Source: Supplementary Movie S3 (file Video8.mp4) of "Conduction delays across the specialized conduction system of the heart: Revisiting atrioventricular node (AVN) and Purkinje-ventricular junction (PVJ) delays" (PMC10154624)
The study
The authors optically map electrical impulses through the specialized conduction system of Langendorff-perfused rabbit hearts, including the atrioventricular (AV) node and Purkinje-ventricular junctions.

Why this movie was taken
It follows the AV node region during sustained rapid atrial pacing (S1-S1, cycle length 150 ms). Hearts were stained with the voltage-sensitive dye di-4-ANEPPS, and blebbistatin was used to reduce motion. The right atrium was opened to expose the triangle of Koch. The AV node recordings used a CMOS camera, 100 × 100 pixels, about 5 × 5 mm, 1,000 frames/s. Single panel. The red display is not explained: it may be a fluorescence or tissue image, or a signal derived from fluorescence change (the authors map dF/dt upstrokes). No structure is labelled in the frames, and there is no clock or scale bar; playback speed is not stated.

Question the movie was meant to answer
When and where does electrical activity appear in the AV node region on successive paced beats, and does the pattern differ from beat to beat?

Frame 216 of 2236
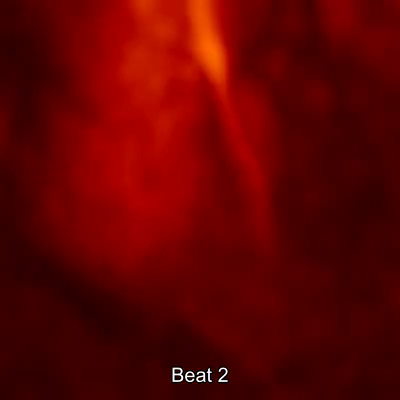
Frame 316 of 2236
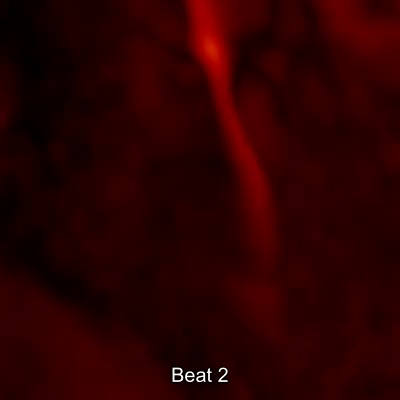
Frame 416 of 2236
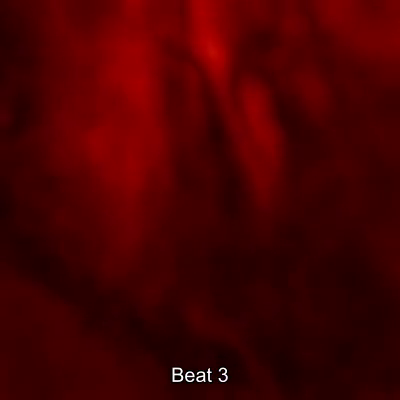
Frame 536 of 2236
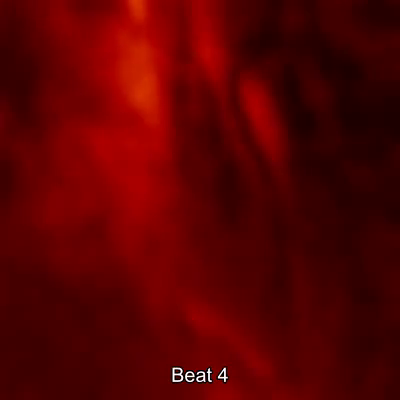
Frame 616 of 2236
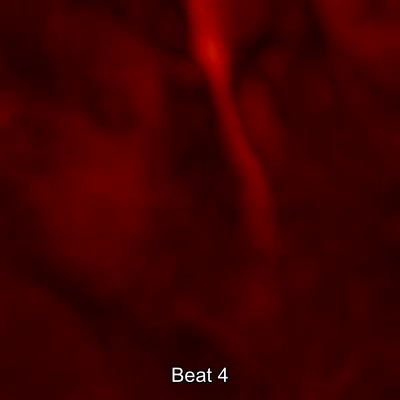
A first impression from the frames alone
Ventricular answers follow alternate nodal responses, a second conduction limit in series with nodal Wenckebach. Seen across the notes: flares follow the bands of Beats 1, 3, 6, 8, 11 and 13 but not those of Beats 2, 4, 7, 10 and 12. The last nodal interval alone does not predict success: about 204 frames before Beat 6's band was followed by an answer, about 206 before Beat 10's was not, and about 188 before Beat 11's was. What separates them is history: every answered band comes about 360 or more frames after the previously answered one (Beat 1's history lies before the movie). Intervals between answered bands run about 363, 402, 360, 394 and 370, so the ventricle inherits a long-short pattern from the nodal cycles. Inference: distal node, His bundle or septal muscle holds a refractory period longer than about 206 ms but shorter than about 360 ms. An AV record alone would show two answers per five atrial beats and hide the two levels.

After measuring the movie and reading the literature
Ventricle skips some AV node impulses during pacing
In one rabbit heart paced every 150 ms, some impulses that crossed the AV node region failed to excite the nearby ventricular muscle, which is the second level of block the authors themselves describe and plot.

Two limits first. No His or ventricular electrogram and no direct His pacing exist for this movie, so the site and cause of the lower block are untested. The claim of strict alternation also depends on two nodal responses that overlap the atrial wave.

The atrium is paced every 150 ms. On most beats a slower wave crosses the nodal region after the atrial flash, and on some the muscle beyond the dark boundary then fires. Six ventricular answers occur in fifteen atrial beats, after beats 1, 3, 6, 8, 11 and 13, with signals of 526-695 against at most 111 at other times. All six follow a nodal wave by 77.2 ± 1.0 ms, although delay from the atrium ranges from 111 to 200. They are conducted beats, not escape beats. The separate nodal waves of beats 2, 7 and 12 are visible and unanswered. Ventricular intervals are 364, 403, 358, 399 and 369, as the reader said.

Nine waves are separate and scoreable. They alternate within each group of three, but two of eight steps go from answered to answered across a pause. The reader's alternation requires extra waves there. I find extra nodal signal at atrial beats 5 and 10, absent at control sites, but none at the third pause. With both counted, alternation is 11 of 11.

The claim that the last interval does not predict success also rests on these two. Clean unanswered waves follow their predecessor by 172-180 ms and clean answered ones by 181-191 ms, which just separates them. The merged waves, unanswered after about 205 and 211 ms, speak against a last-interval rule. An ordinary refractory gate suffices, since a blocked impulse need not reset it.

I first took weaker distal signal on unanswered beats as evidence for the node-His end. A wider test shows these waves are weaker mid-path and proximally too, with overlap, so weak nodal output remains possible.

Video7 shows the same failure on its one premature beat; Video6 conducts in sinus rhythm. The sustained pattern rests on one recording.

The source paper already reports the main point. Figure 3, apparently this recording, shows beats 1 and 3 conducted, beat 2 lost between node and His, and beat 4 between atrium and node. The text gives block at both levels and a His refractory period of 185 ± 15 ms. Two-level block is also familiar clinically, though the opened cases have the opposite order.

What remains is small: the longer sequence, the long-short ventricular rhythm, and possible late nodal responses at two of three pauses that the labels or figure treat as block. Full-rate raw traces could settle that.

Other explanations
1) Authors' four-beat account: 1 conducts, 2 fails node-to-His, 3 conducts, 4 fails atrium-to-node. For: no separate band after 4, 9, 14, and 1 of 3 pauses shows no extra response. Against: extra nodal signal at beats 5 and 10. A variant of the same two-level block; about 30%.
2) Gate set only by the last interval, about 181 ms. For: all 6 clean bands with a clean predecessor separate. Against: 2 merged responses at about 205 and 211 unanswered. About 15%.
3) Decremental, weak nodal output rather than refractory His. For: unanswered waves weaker along the whole path. Against: overlap at the distal and proximal sites; fixed band-to-V time. About 35% as a contributor; not separable here.
4) Junctional or ventricular escape. Against: band-to-V SD 1.0 while V-V ranges 358-403. Under 3%.
5) Display effect: excluded by contrast (526-695 vs at most 111). Block only in this local muscle: not excluded without an ECG, about 5%; the paper's ventricular refractory period (about 157, Fig 3F) is shorter than these intervals.

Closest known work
Nearest: PMC10154624 (source, opened): same preparation, pacing rate, two levels and His-refractoriness explanation. Left as new: only the longer beat sequence, the long-short V-V series, and extra nodal signal under atrial beats 5 and 10.
PMC6393571 (opened): alternating Wenckebach in atrial flutter from two sequential AV node levels, 2:1 above and Wenckebach below; human ECG, order reversed, no nodal imaging.
PMC5783887 (opened): same in atrial tachycardia, 2:1 proximal and Wenckebach distal; ECG only.
PMC8485820 and PMC4722014 (search openings only): intra-His Wenckebach; atrial exit block with nodal Wenckebach.
Proximal Wenckebach with distal 2:1 as a long-recognised clinical form is from memory; I opened no paper that tests it.

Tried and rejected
Counting every beat as having a separate band (4/5, 9/10 and 14 do not). My first reading that smaller distal amplitude points to the node-His end: over 25 shifted regions the difference is present mid-path and proximally too. A ventricular region overlapping the caption, redone caption-free. Sites n6 and n7, at noise level on most beats. Escape rhythm, rejected by the fixed band-to-V time. Splicing: one 153-frame interval, no visible cut, no duplicate frames.

